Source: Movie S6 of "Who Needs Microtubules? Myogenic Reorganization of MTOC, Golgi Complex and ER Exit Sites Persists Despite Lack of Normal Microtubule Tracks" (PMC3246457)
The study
The authors use the mouse skeletal muscle cell line C2, which differentiates in culture from single myoblasts into multinucleated myotubes. They disturb microtubules with drugs and examine the microtubule-organizing center, Golgi complex and ER exit sites. They also film microtubule growth in living myoblasts and myotubes.

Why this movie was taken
It is the untreated, "before" recording of a myotube that was later given nocodazole (5 µg/ml, 1 hour), a drug that depolymerizes microtubules, and then washed. The cell expresses EB3-GFP, a fluorescent form of a protein that binds the plus ends of growing microtubules. (The related figure legend says EB1-GFP; the movie caption says EB3-GFP.) Single channel, one panel, shown in grey with contrast apparently inverted, so darker means more GFP. Confocal imaging at 37°C; the methods give 1 frame per second before the drug. There are 25 frames, with no printed clock, labels or scale bar.

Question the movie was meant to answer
In a myotube before drug treatment, where is the EB3-GFP signal, and how does it move over time, in the cytoplasm and around nuclei?

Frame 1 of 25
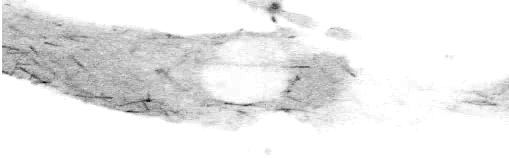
This is a stretch of a C2 myotube, a syncytium formed by myoblast fusion, whose microtubules should mostly run along its length and support transport and organelle positioning. In other work, differentiating muscle cells move centrosomal proteins to the nuclear envelope, where microtubules are nucleated, and regrowth also starts from pericentrin-positive seeds in the cytoplasm (PMC5640514), so no single centrosome need dominate. EB3-GFP recognizes the GTP-tubulin-like cap at growing plus ends and leaves as the lattice matures behind, so each comet marks a polymerizing microtubule, while stable or shrinking ones go largely unmarked. This recording sets the baseline before nocodazole removes the polymer.

The myotube is actively growing microtubules: EB3-GFP forms many short streaks above a diffuse pool of unbound cytoplasmic protein. Most streaks lie roughly along the cell's long axis, many near its lower edge, with some oblique ones in the interior. The pale, EB3-poor area is nuclear. A thin strand of signal crosses it and ends in a comet at the far side, so it is either one nucleus with a grooved surface or two adjoining nuclei. Other comets hug the nuclear margin, and a cluster sits at one nuclear end. These could be microtubules starting at the envelope or merely passing it; a still frame cannot give direction, so the coming frames must show which.

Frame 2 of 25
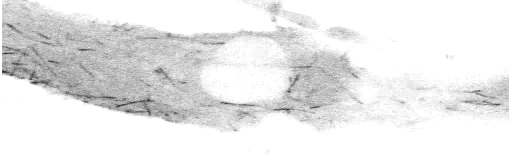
The myotube shows a different level of its microtubule array rather than one second of growth. The nucleus is larger, cleaner and sharper-edged, the strand across it has faded to about half, and cytoplasm appears in the thin region beyond, so the optical section has moved closer to the nuclear middle. A full-length comet that now lies just past the nucleus near the lower edge most simply entered the section, as did much of the signal in the thin region. I would not match streaks into tracks across this step: in other work on differentiating mouse myoblasts, microtubules grow at about 0.17 micrometres per second (PMC1971230), so a plus end should move by much less than a comet length.

The comet at the end of the strand has paled in place together with the strand, as expected if it lies nearer the nuclear surface; cap loss is not needed to explain it. By contrast, the signal at the nuclear end persists and now forms an oblique rod beside the envelope, and the small cluster in the cytoplasm off the opposite nuclear side also remains, so these structures span both sections. Lasting signal at these places could mean repeated growth from local sites or EB3 held there, but outward movement has not been shown.

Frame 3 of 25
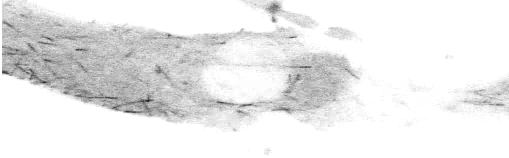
The optical section returns close to the first one, so much of the apparent change around the myotube is a change of level rather than growth. The comet past the nucleus near the lower edge is gone and the thin region beyond has paled with it, which is best read as both leaving the section. The comet at the end of the strand is dark again, and so is the strand itself, so its plus end need never have lost its cap.

In the broad cytoplasm away from the nucleus, two short isolated comets lie farther from it along the myotube axis than before, by less than their own length. Growth in that direction is possible, but because the section shifted between the frames, this displacement cannot be taken as a growth rate or as a direction for the population.

Near the nucleus, EB3 looks redistributed more than advanced. The oblique rod beside the envelope has lost its middle but keeps signal at both ends, with a second short streak against the nucleus. This could be two or more plus ends on overlapping microtubules at slightly different depths, probably not one long comet, but the ends have not clearly moved outward.

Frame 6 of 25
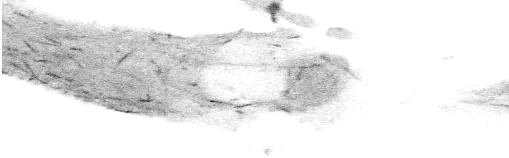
The myotube is growing microtubules in both directions along its axis, now shown by several plus ends that advance steadily. Along the lower nuclear margin, two successive comets shift toward the broad cytoplasm, the leading one darkest at its front as expected for a fresh cap. Beside the upper margin, a comet advances the opposite way, and a short one in the cytoplasm heads toward the nucleus. So at least some perinuclear ends are passing or arriving rather than starting at the envelope, and neighbouring microtubules are probably antiparallel.

Farther out, the isolated comet keeps moving away from the nucleus over three consecutive steps, which makes that direction credible. An oblique comet advances and lengthens, from faster growth or better focus.

The comet at the end of the strand barely moves, dims, then signal appears farther on, suggesting pause and resumption, though another end could have entered. The rod at the nuclear end fades without clear outward movement, so repeated nucleation there remains unproven. The strand across the nuclear area and a slight haze over it strengthen together, so the section is creeping toward the nuclear surface, and slow fading must be read with that in mind.

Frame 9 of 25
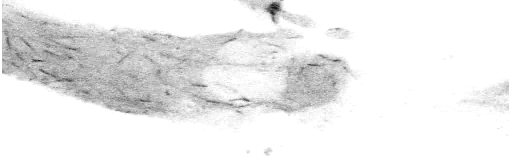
In the broad cytoplasm the myotube is growing mainly away from the nucleus. Several comets there, including the well-separated dark one, creep steadily along the axis for three steps, and one near the lower edge stays darkest at its front, where the newest cap should be. A nearby fainter end sharpens into a clear comet.

Opposite growth persists around the nucleus. The short comet heading toward it reaches the nuclear margin and slightly overlaps it, so this end arrives rather than starts there. Along the lower margin, one end still advances outward, while a newly distinct one grows the other way beside it, giving direct local evidence of mixed polarity.

Not every comet keeps its signal. The oblique interior comet pales and stops advancing, through cap loss or because it leaves the section, which is still drifting toward the nuclear surface; the frames cannot separate the two. The rod at the nuclear end has largely gone, with the same ambiguity. Short comets now line the margin of the dense cytoplasm beyond the nucleus, but their origin is unclear, so nucleation at the envelope remains undemonstrated.

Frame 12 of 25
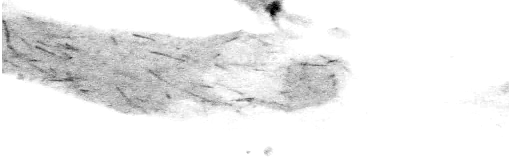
The myotube is running plus ends past its nucleus from both sides, so the perinuclear array is a through-route as well as a possible source. In the dense cytoplasm beyond the nucleus, one of the comets of unclear origin now advances step by step toward it, so that end did not start at the nearby envelope. The comet that had reached the opposite nuclear margin continues onto the pale nuclear area, and a finer one creeps across beside it. They run just outside the envelope: haze over the nucleus and the strand across it keep strengthening, so the section is now close to the nuclear surface.

In the broad cytoplasm, two comets near the upper side sharpen, lengthen and advance away from the nucleus, as most moving ends there now do. Longer comets could mean faster growth or slower EB3 loss, but a microtubule settling into the drifting focal plane would look the same.

One better candidate for local initiation appears: a faint spot at the margin of the upper nuclear lobe becomes a short comet that moves along the margin. It could equally have risen into focus, so nucleation there is plausible but unproven.

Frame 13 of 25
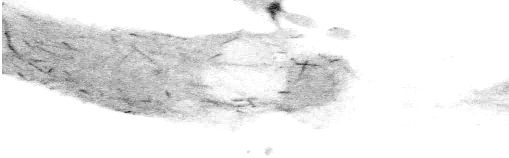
The myotube keeps the same kind of array, with growing ends still spread through the cytoplasm and along the nuclear margins, but this step cannot be read as one second of growth alone. Many comets can still be matched to the previous frame, yet about a third of those in the broad cytoplasm cannot, including long ones near the upper side, and the comets crossing the pale nuclear area fade; the cell edge and neighbouring cell fragments change too. Simultaneous catastrophe of so many microtubules would not alter neighbouring cells, so a focal shift is the likely cause, and earlier tracks should stop here.

The haze over the nucleus falls back by nearly half, to its level several frames earlier, so the section has moved away from the nuclear surface toward the middle. The EB3 strand still divides the pale area but is weaker than before, so it follows the nuclear surface. Comets still line the upper and lower nuclear margins, so these remain favoured growth paths. In the dense cytoplasm beyond, an oblique streak now crosses an axial one, so microtubules there overlap at steep angles. Neither arrangement shows where those microtubules began.

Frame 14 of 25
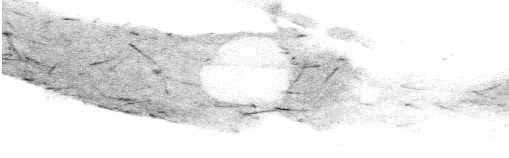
The myotube presents another optical level rather than one second of growth: many comets are replaced, and the cell outline and neighbouring fragments also change. I would therefore restart tracking here. Frame 13 was probably a transition, and this plane, rather than that one, gives the clearer section through the nucleus.

EB3-GFP is sharply excluded from the nucleus, as expected if the EB3 dimer, over 100 kDa with GFP, is too large to diffuse readily through nuclear pores. The strand across it has faded to about a third of its previous strength as the section moves toward the nuclear middle. A strand confined to one level fits a shallow cytoplasmic groove in the surface of one two-lobed nucleus better than a gap separating two nuclei, which should persist with depth. EB3 forms no continuous rim on the envelope; instead, short spots and streaks sit along the side facing the dense cytoplasm. The roundest could be plus ends seen end-on.

Beneath the nucleus, long streaks run along the cell edge, probably tandem plus ends on bundled microtubules. Beyond the dense cytoplasm, a thin stretch now contains comets, suggesting that the myotube and its dynamic array continue there.

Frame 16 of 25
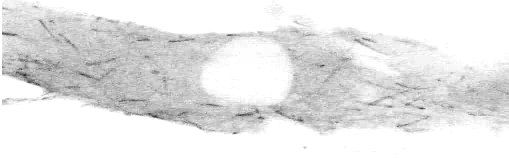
The myotube carries growing plus ends past its nuclear region and into the thin stretch beyond, again in both directions. Below the nucleus, a long comet keeps its leading end moving toward the broad cytoplasm; in the dense cytoplasm on the other side, a short comet creeps away from the nucleus. In the thin stretch, one end advances toward the nucleus while another, darkening at its tip, extends the opposite way, so mixed polarity is not confined to the perinuclear zone.

The much richer, criss-crossing array in that stretch mostly reflects a further change of focus, since its cytoplasm comes into view, as does a thin process beside the opposite, broad end of the cell. It is not a burst of nucleation.

The dividing strand has vanished, leaving one smooth oval with almost no EB3 inside. This section is near the nuclear middle, so a single nucleus with a groove on one face is now the best reading. EB3 still forms no continuous nuclear rim.

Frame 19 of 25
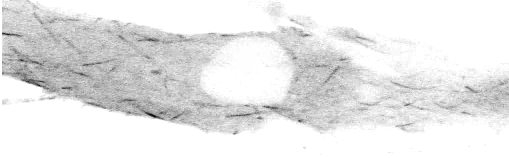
The myotube keeps growing microtubules both ways along its axis, with only a modest excess running from the thin stretch, past the nucleus, and out into the broad cytoplasm. At the notch below the nucleus, a plus end enters from the dense-cytoplasm side and follows the nuclear margin, while the comet ahead of it keeps advancing outward. In the thin stretch, a curved comet grows toward the nucleus, then slows. In the broad cytoplasm, an oblique end climbs away toward the upper edge. Since ends on opposite sides share this direction, such growth does not simply radiate from the nucleus, although sources on the envelope are not excluded.

Other ends run against it: one in the thin stretch extends the other way, then weakens. In the dense cytoplasm, the short axial comet stalls and fades, by pausing, losing its cap or leaving focus, while an oblique neighbour sharpens almost in place, probably partly through focus.

The single smooth oval persists without a dividing strand, further favouring one nucleus.

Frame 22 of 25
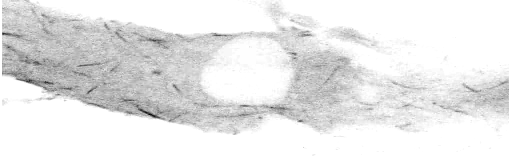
The myotube still sends plus ends past its nucleus into the broad cytoplasm, now along both nuclear margins. Below the nucleus a long comet pushes its leading tip outward as it pales, and a comet under the upper cell edge creeps the same way. More of the moving ends now run this way, but not all: near the lower edge of the broad cytoplasm, one end advances steadily toward the nucleus, darkest at its tip, probably on an antiparallel neighbour.

Fresh ends also appear away from the nucleus. Two faint spots in the broad cytoplasm become short oblique comets, which could be local nucleation, regrowth after a pause, or ends tilting into focus. Two short streaks sharpen at the nuclear margin facing the dense cytoplasm, and the upper one begins to reach outward, though too little yet to call a path.

Most other EB3 signals barely move, including a compact spot and several streaks. These may be slow ends, ends growing across the focal plane, or EB3 retained on bundles. The oblique comet in the dense cytoplasm dims without moving, consistent with cap loss or defocus.

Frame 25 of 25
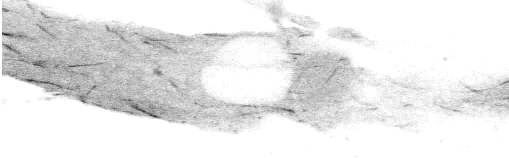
The myotube ends this baseline with plus ends still growing both ways along its axis, so turnover has not run down before nocodazole. About three moving ends in four run from the thin stretch toward the broad cytoplasm, including those along the upper nuclear margin. Against them, a comet below the nucleus advances toward the notch, darkest at its tip, and another in the upper broad cytoplasm creeps nuclear-ward.

A short streak on the nuclear margin facing the dense cytoplasm now lengthens outward, its tip stepping away from the envelope in every frame while its rear stays at the margin. That makes it the best candidate for envelope-associated growth, though it could be a microtubule that passed over the nucleus and emerged here.

The compact spot stays put, unlike a growing end in this plane; it may be EB3 held at a structure. The dense-cytoplasm oblique comet is fainter but still in place, so outright cap loss looks unlikely. In the thin stretch the curved comet fades in place, but the surroundings pale too, so defocus may contribute.

A faint strand again crosses the nuclear area as the section drifts back toward the nuclear surface, as expected for a groove on one face of a single nucleus.

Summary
The myotube keeps its microtubule array in constant turnover. EB3-GFP marks the growing plus ends as short comets above a diffuse unbound pool, while stable and shrinking microtubules stay largely unmarked. At the nominal 1 frame per second, frames 1–12 (about 0–11 s) show plus ends growing mostly along the cell axis, in both directions. Some leave the nuclear region, while others reach the nuclear margin or cross over the nucleus. In frames 14–25 (about 13–24 s) the myotube still grows ends through the thin stretch, past the nucleus and into the broad cytoplasm. In the broad cytoplasm, moving ends run away from the nucleus about two to three times as often as toward it, in both halves of the movie, and antiparallel growth persists to the end. Over half of the EB3 streaks barely shift in three seconds. The optical section changes: it jumps at frame 2, drifts toward the nuclear surface in frames 3–12, returns toward the nuclear middle at frames 13–16, then slowly drifts back. Many comets that appear or fade therefore reflect level rather than growth or cap loss, and tracks cannot be joined across frames 1–3 or 12–16.

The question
The movie answers this partly. Location is clear: EB3-GFP lies in comets throughout the cytoplasm, along the cell edges and along the nuclear margins. It is excluded from the nuclear interior and forms no continuous perinuclear rim (frames 14, 16, 25). Movement is fairly clear over short runs: comets advance along the axis both ways (frames 3–12, 16–25), and several arrive at or pass the nucleus (frames 9, 12, 19). Moving comets advance by about 1.5% of the nucleus's length per frame. Without a scale bar this is not an absolute speed, but for a nucleus of about 12–15 micrometres (my assumption) it would be near 0.2 micrometres per second, close to the 0.14–0.18 measured in differentiating mouse myoblasts (PMC1971230). Origin is not settled. A spot at the nuclear margin (frame 12) and especially a streak that lengthens steadily outward from the margin (frames 22–25) could be envelope-associated growth, but passing or refocused ends could look the same.

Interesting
1. A compact EB3-GFP spot stays in the broad cytoplasm about half a nuclear length from the nucleus, at nearly the same place from frame 1 to 25, though weaker around frames 8–12 when the section drifts. A similar spot lies on the same side of the nucleus in the recording of this myotube after nocodazole washout, where it stands out while comets are almost absent. If it is the same spot, it does not depend on ongoing microtubule growth. It could be a residual centrosome or other organizing site, or an aggregate. In related cells, microtubules regrow from pericentrin-positive cytoplasmic seeds as well as from the nuclear envelope (PMC5640514). Pericentrin or γ-tubulin labelling would test this.

2. A thin EB3-bearing strand crosses the pale nuclear area whenever the section lies near the nuclear surface (strongest in frames 9–12) and disappears at the nuclear middle, leaving one smooth oval (frames 16–19). The washout recording shows a similar strand, with the same dependence on level, when comets are almost absent. It is therefore most likely diffuse cytoplasm in a groove on one face of a single nucleus, rather than a growing microtubule or a gap between two nuclei. DNA and lamin labelling with z-stacks would confirm it.

3. Neighbouring microtubules often grow in opposite directions, even beside the nucleus, suggesting dispersed start sites. Mixed polarity is well supported; the dispersed origin is only moderately likely. Fast volumetric EB3 tracking with labelled nucleation factors, Golgi and envelope could locate the sources.

